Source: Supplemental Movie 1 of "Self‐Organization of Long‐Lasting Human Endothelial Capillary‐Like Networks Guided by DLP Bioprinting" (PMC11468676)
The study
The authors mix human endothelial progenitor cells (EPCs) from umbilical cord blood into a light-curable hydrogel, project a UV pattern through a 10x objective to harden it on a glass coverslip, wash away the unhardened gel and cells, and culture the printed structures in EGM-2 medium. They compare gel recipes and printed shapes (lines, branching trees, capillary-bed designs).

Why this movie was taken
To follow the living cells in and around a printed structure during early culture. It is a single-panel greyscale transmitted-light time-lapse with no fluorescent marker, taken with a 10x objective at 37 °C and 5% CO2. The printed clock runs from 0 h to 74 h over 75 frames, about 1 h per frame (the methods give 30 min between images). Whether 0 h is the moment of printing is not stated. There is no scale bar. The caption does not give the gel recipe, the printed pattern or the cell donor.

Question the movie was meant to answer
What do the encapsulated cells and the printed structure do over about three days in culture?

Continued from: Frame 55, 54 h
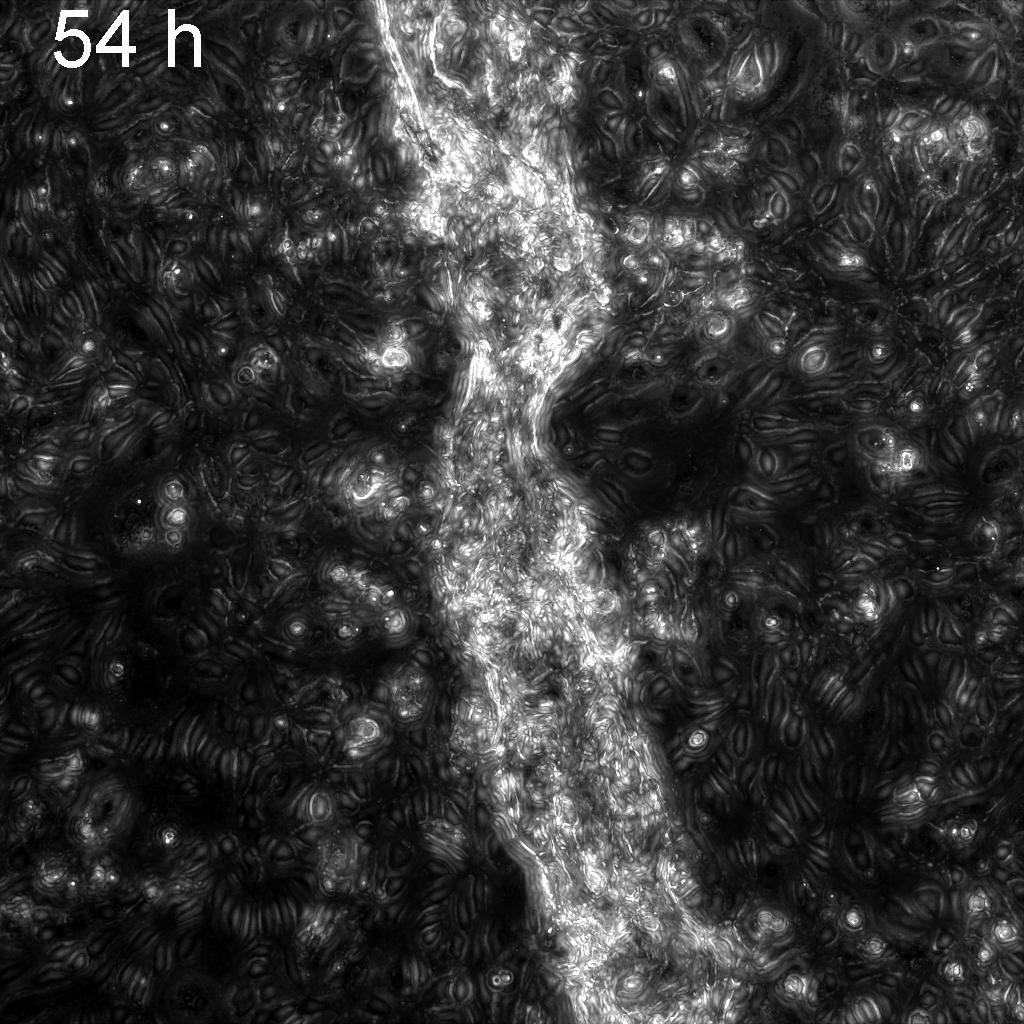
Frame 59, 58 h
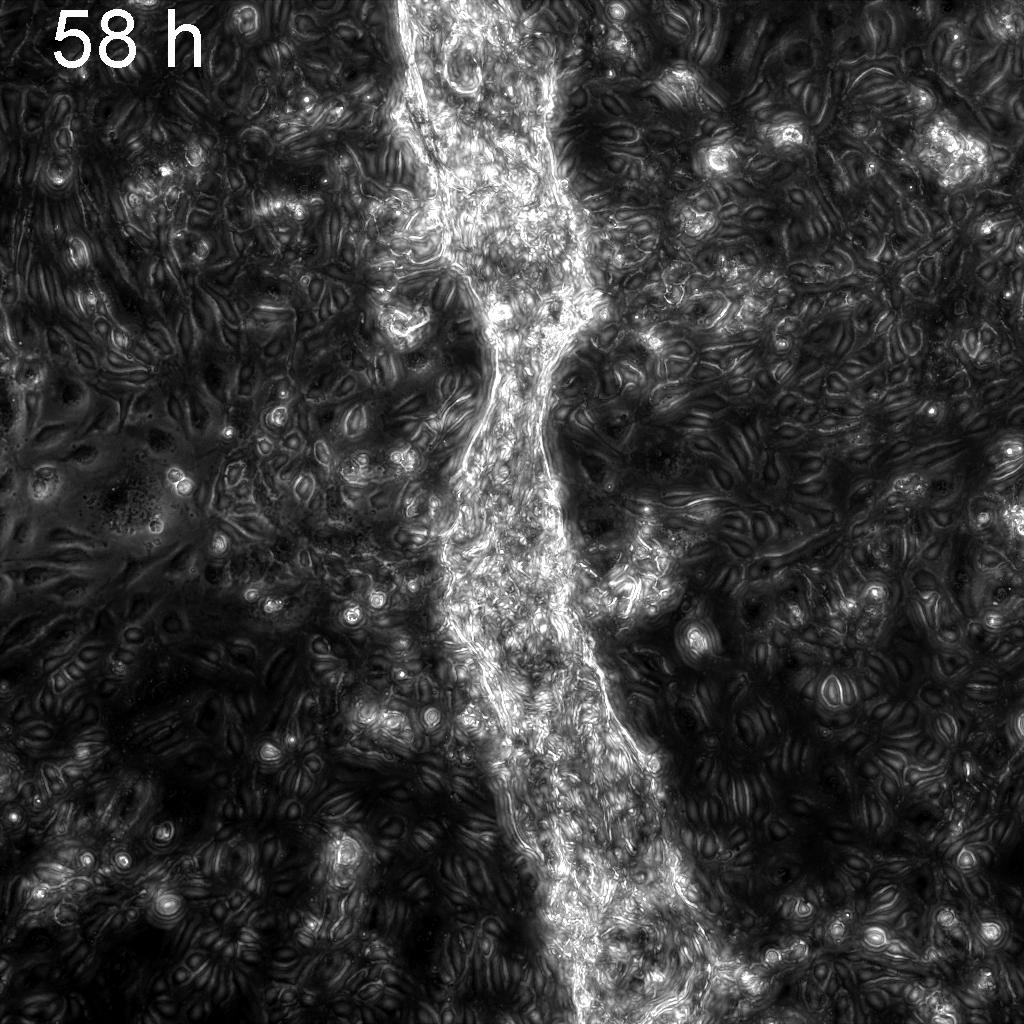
The endothelial tissue is turning its one-sided notch into a two-sided neck. The notched flank hardly moves, while the opposite flank, which lagged at 54 h, draws in most from 57 h, leaving the neck roughly two-thirds of its 54 h width. Narrowing also extends into the upper strip and the segment below. Both edges become smooth, bright and lined by lengthwise cells, as expected if actomyosin tension runs along the margins and through cell contacts. Weakened gel probably lets them yield, but gel loss or cells leaving could also thin the strip.

The retracting flanks leave cells behind: the mid-flank cluster compacts but stays linked by thin strands, and cells fan out beside the upper knot at 58 h. These attachments probably resist the inward pull.

Outside, sharper focus at 55 h reveals broad, flat cells covering the dark area beside the notch. Some gaps I noted earlier may therefore have been thin, defocused cells rather than bare glass.

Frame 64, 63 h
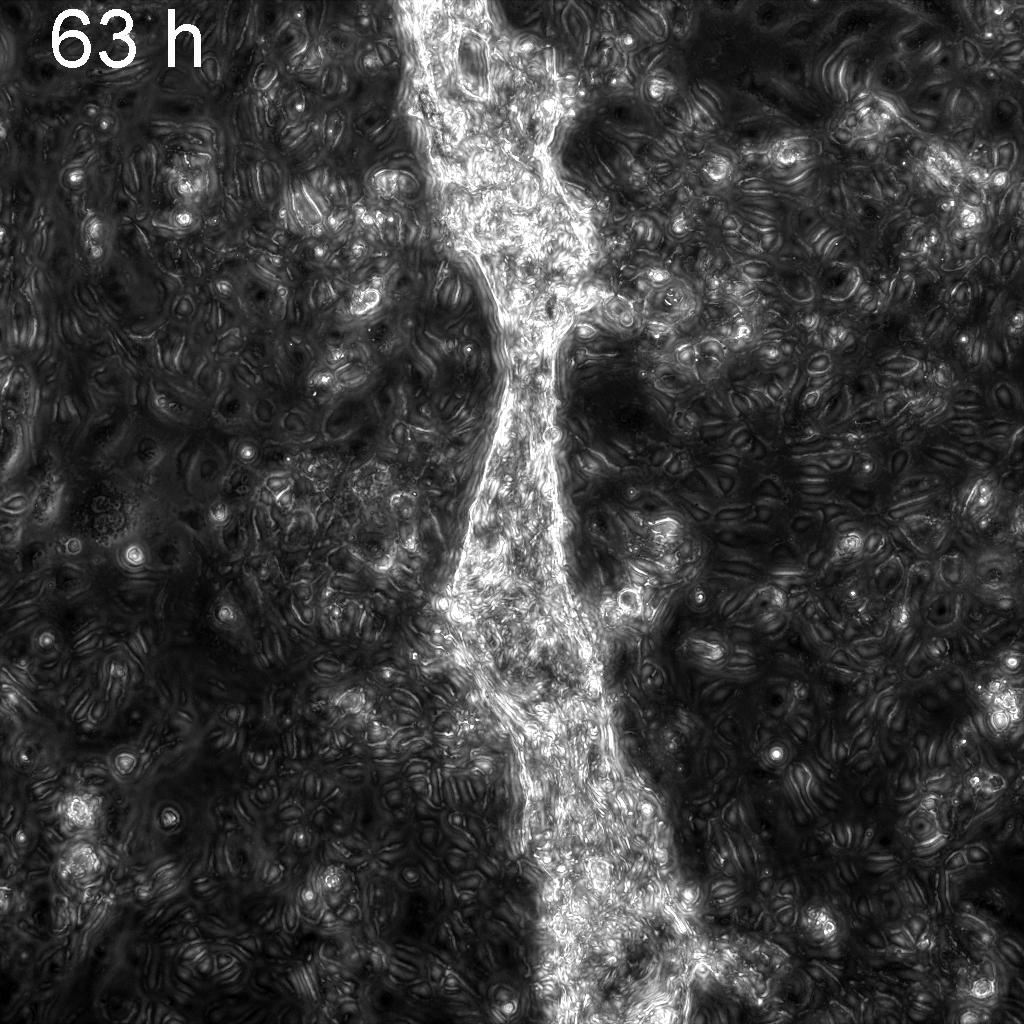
The endothelial tissue is lengthening its neck rather than thinning it further. The narrowest part holds nearly constant while the segment below draws in, turning the short waist into a long, nearly straight-sided taper. Lengthwise cells follow both edges, so actomyosin tension probably spreads along the tissue through cell contacts. Compacted cells or remaining gel may resist further thinning. Lower down, the former straight edge pulls inward and a milder second waist appears; a new notch cuts the flank above the upper knot by 62-63 h.

The side attachments resist only temporarily. The fan beside the upper knot is mostly gone by 61-62 h, leaving a smooth concave edge, and the mid-flank cluster spreads and breaks into smaller groups. Their cells may have retracted, detached or joined the sheet.

Outside, clearer focus at 61 h reveals broad, closely spaced cells across both flanks, strengthening the reading of a near-continuous sheet. Striping returns afterward, so the later dark areas are not evidence of cell loss.

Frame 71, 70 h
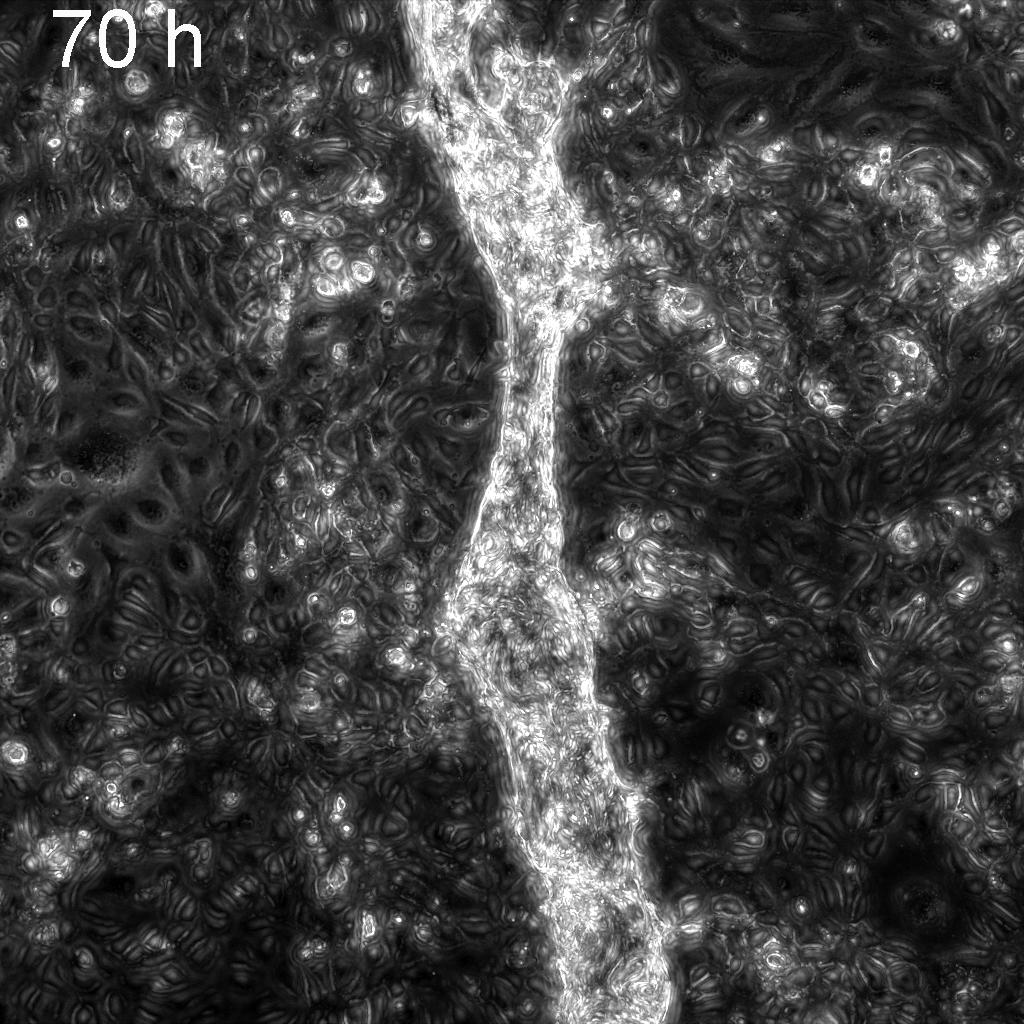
The endothelial tissue is now narrowing mainly above and below its neck, making the strip more cord-like. The neck keeps its width, supporting the idea that packed cells or residual gel resist further thinning. Just above it, a shoulder stays tethered to the sheet until about 66 h, then gives way by 68 h, leaving a smooth flank lined by lengthwise cells. The lower cord loses its side projection and narrows by roughly a quarter at its widest, so the second waist I noted at 63 h was less a lasting constriction than part of broader narrowing. Actomyosin tension probably reels in these margins as attachments release, though gel digestion or cells leaving could contribute.

Near the upper end, a cleft separates a side lobe from the main cord by 70 h; the earlier opening there probably stretched and broke through the edge.

Outside, clearer focus at 68 h shows closely fitted cells on both sides of the neck. The sheet thus persists as the strip contracts, although rounded clusters remain, and their fate is unresolved.

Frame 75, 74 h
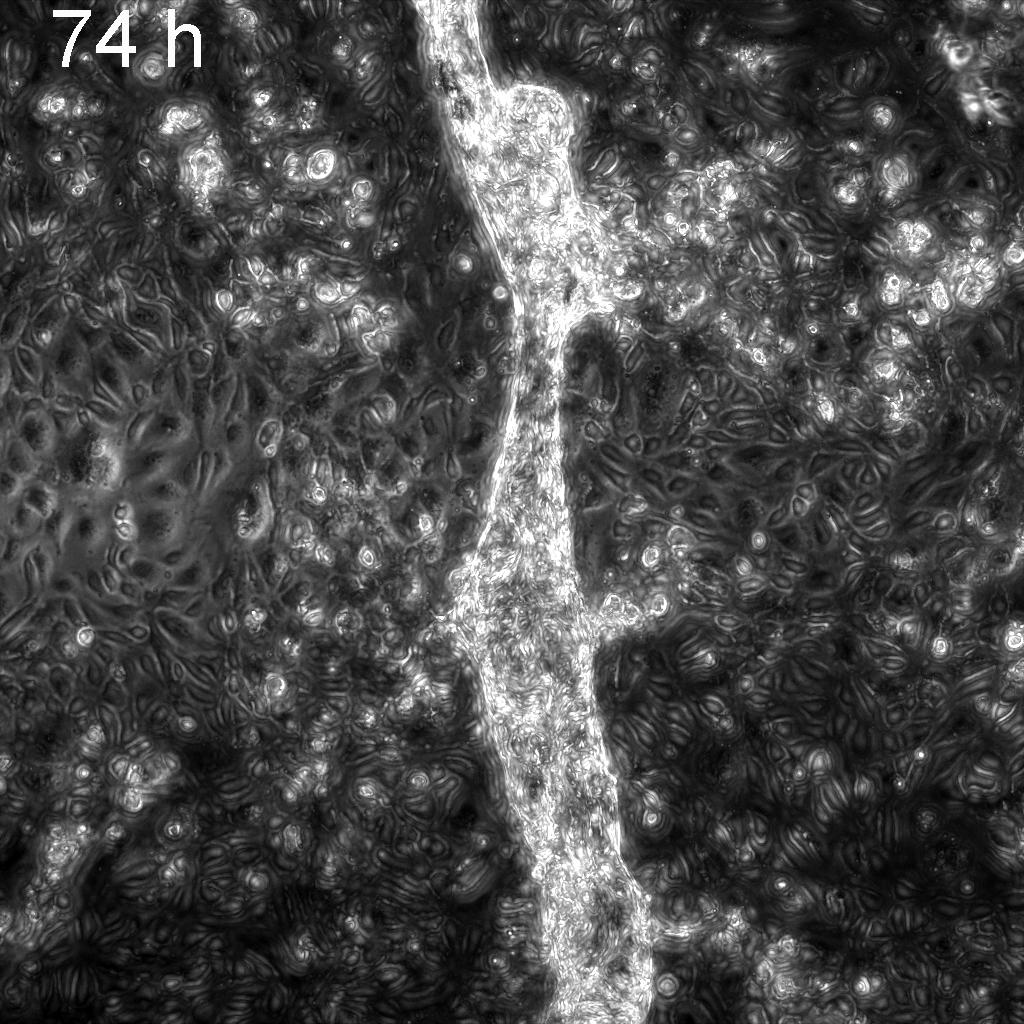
The endothelial cord is reeling in its last large side lobe while the neck nearly holds its width, so contraction now mainly smooths the outline. The lobe near the upper end loses its tie to the sheet by 71 h, rounds into a finger at 72 h, then shortens and merges with the cord as the cleft closes to a shallow notch. Actomyosin tension and cell-cell cohesion would explain this once the attachment released. The lower cord straightens as one flank draws in. Pointed tethers remain below the upper knot and on the mid-strip, where the sheet probably still pulls back.

Outside, clearer focus at 73-74 h again shows broad, flat, closely spaced cells, although rounded clusters persist.

Over 74 h, then, cells spread from the strip and helped cover the glass, while the strip became a dense cord rather than keeping its early shape. No lasting lumen is visible, and unlabelled images cannot separate traction from gel digestion or count surviving cells.

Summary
Endothelial progenitor cells grip glass, gel and each other, and the balance among these attachments sets the tissue's form. At 0 h many already lay flat outside the printed strip, while rounded cells crowded within it. By 5 h cells were moving outward, and by 15 h they nearly covered the glass, mostly through migration, with possible division. From about 10 h the strip became a dense, coarse-textured band, then regrouped with little overall narrowing; cells lined up along its edges and pale openings appeared and filled. Between 27 and 31 h the cap of its lower lobe was carried back toward the mid-strip, the lobe gave way to a ragged cord, and from 36 h knots formed. Between 50 and 58 h a notch became a two-sided neck. The neck then nearly held its width while tissue above and below narrowed, side attachments released and lobes were reeled in, leaving a smooth cord by 74 h beside a largely persistent sheet. Actomyosin traction on weakened gel probably drove this, though proteolysis, detachment and cell loss could contribute.

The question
The movie answers this partly. It clearly shows cells spreading beyond the strip and helping to cover the glass (0, 5, 15 and 25 h), while the printed structure loses its early shape and becomes a narrower cord (25, 50, 58 and 74 h). Many cells stay active, and lengthwise alignment is plain at 58 h. The movie does not show which outer cells came from the gel, how many survived or divided, or how much gel remains. Most openings in the strip do not last, one lasts about a day before breaking through the edge, and no perfusable lumen is demonstrated. The paper's second movie, of a branched structure, shows a similar change into smooth, locally constricted cords with flat cells between them over 59 h. The behaviour is therefore not unique to this strip, but without recipes or conditions it cannot be tied to the gel or the pattern.

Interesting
1. The neck forms late and abruptly, although the upper strip had been narrowing steadily since about 25–30 h. At the future neck, width falls modestly up to 50 h, then to about a third within 8 h, and thins little more. The gel or its anchorage may fail locally at a threshold, after which packed cells resist. The timing is clear, the cause uncertain. Fluorescent gel, myosin and MMP inhibitors, and laser cuts measuring recoil would separate the forces from digestion.

2. Openings form among strip cells from about 18 h and at 47–49 h, then fill, but one near the upper end is visible from about 43 h, gains a bright rim, and breaks through the margin at about 68–70 h. The short-lived ones are probably traction-made gaps; the longer one could be a gap or an early lumen-like space. Confocal stacks with VE-cadherin, podocalyxin and collagen IV staining would test for polarised lumens.

3. Bright rounded cells in the sheet increase between 25 and 48 h, while focus is steady, and are again abundant at 74 h, some beside the tethered upper cord. They could be crowded, dividing, dying or detaching cells. The early rise is fairly secure; counts after the 49 h focus change are not comparable with it, and their fate is unknown. Z-stacks with a caspase-3/7 reporter and a nuclear label for mitosis would distinguish these fates.

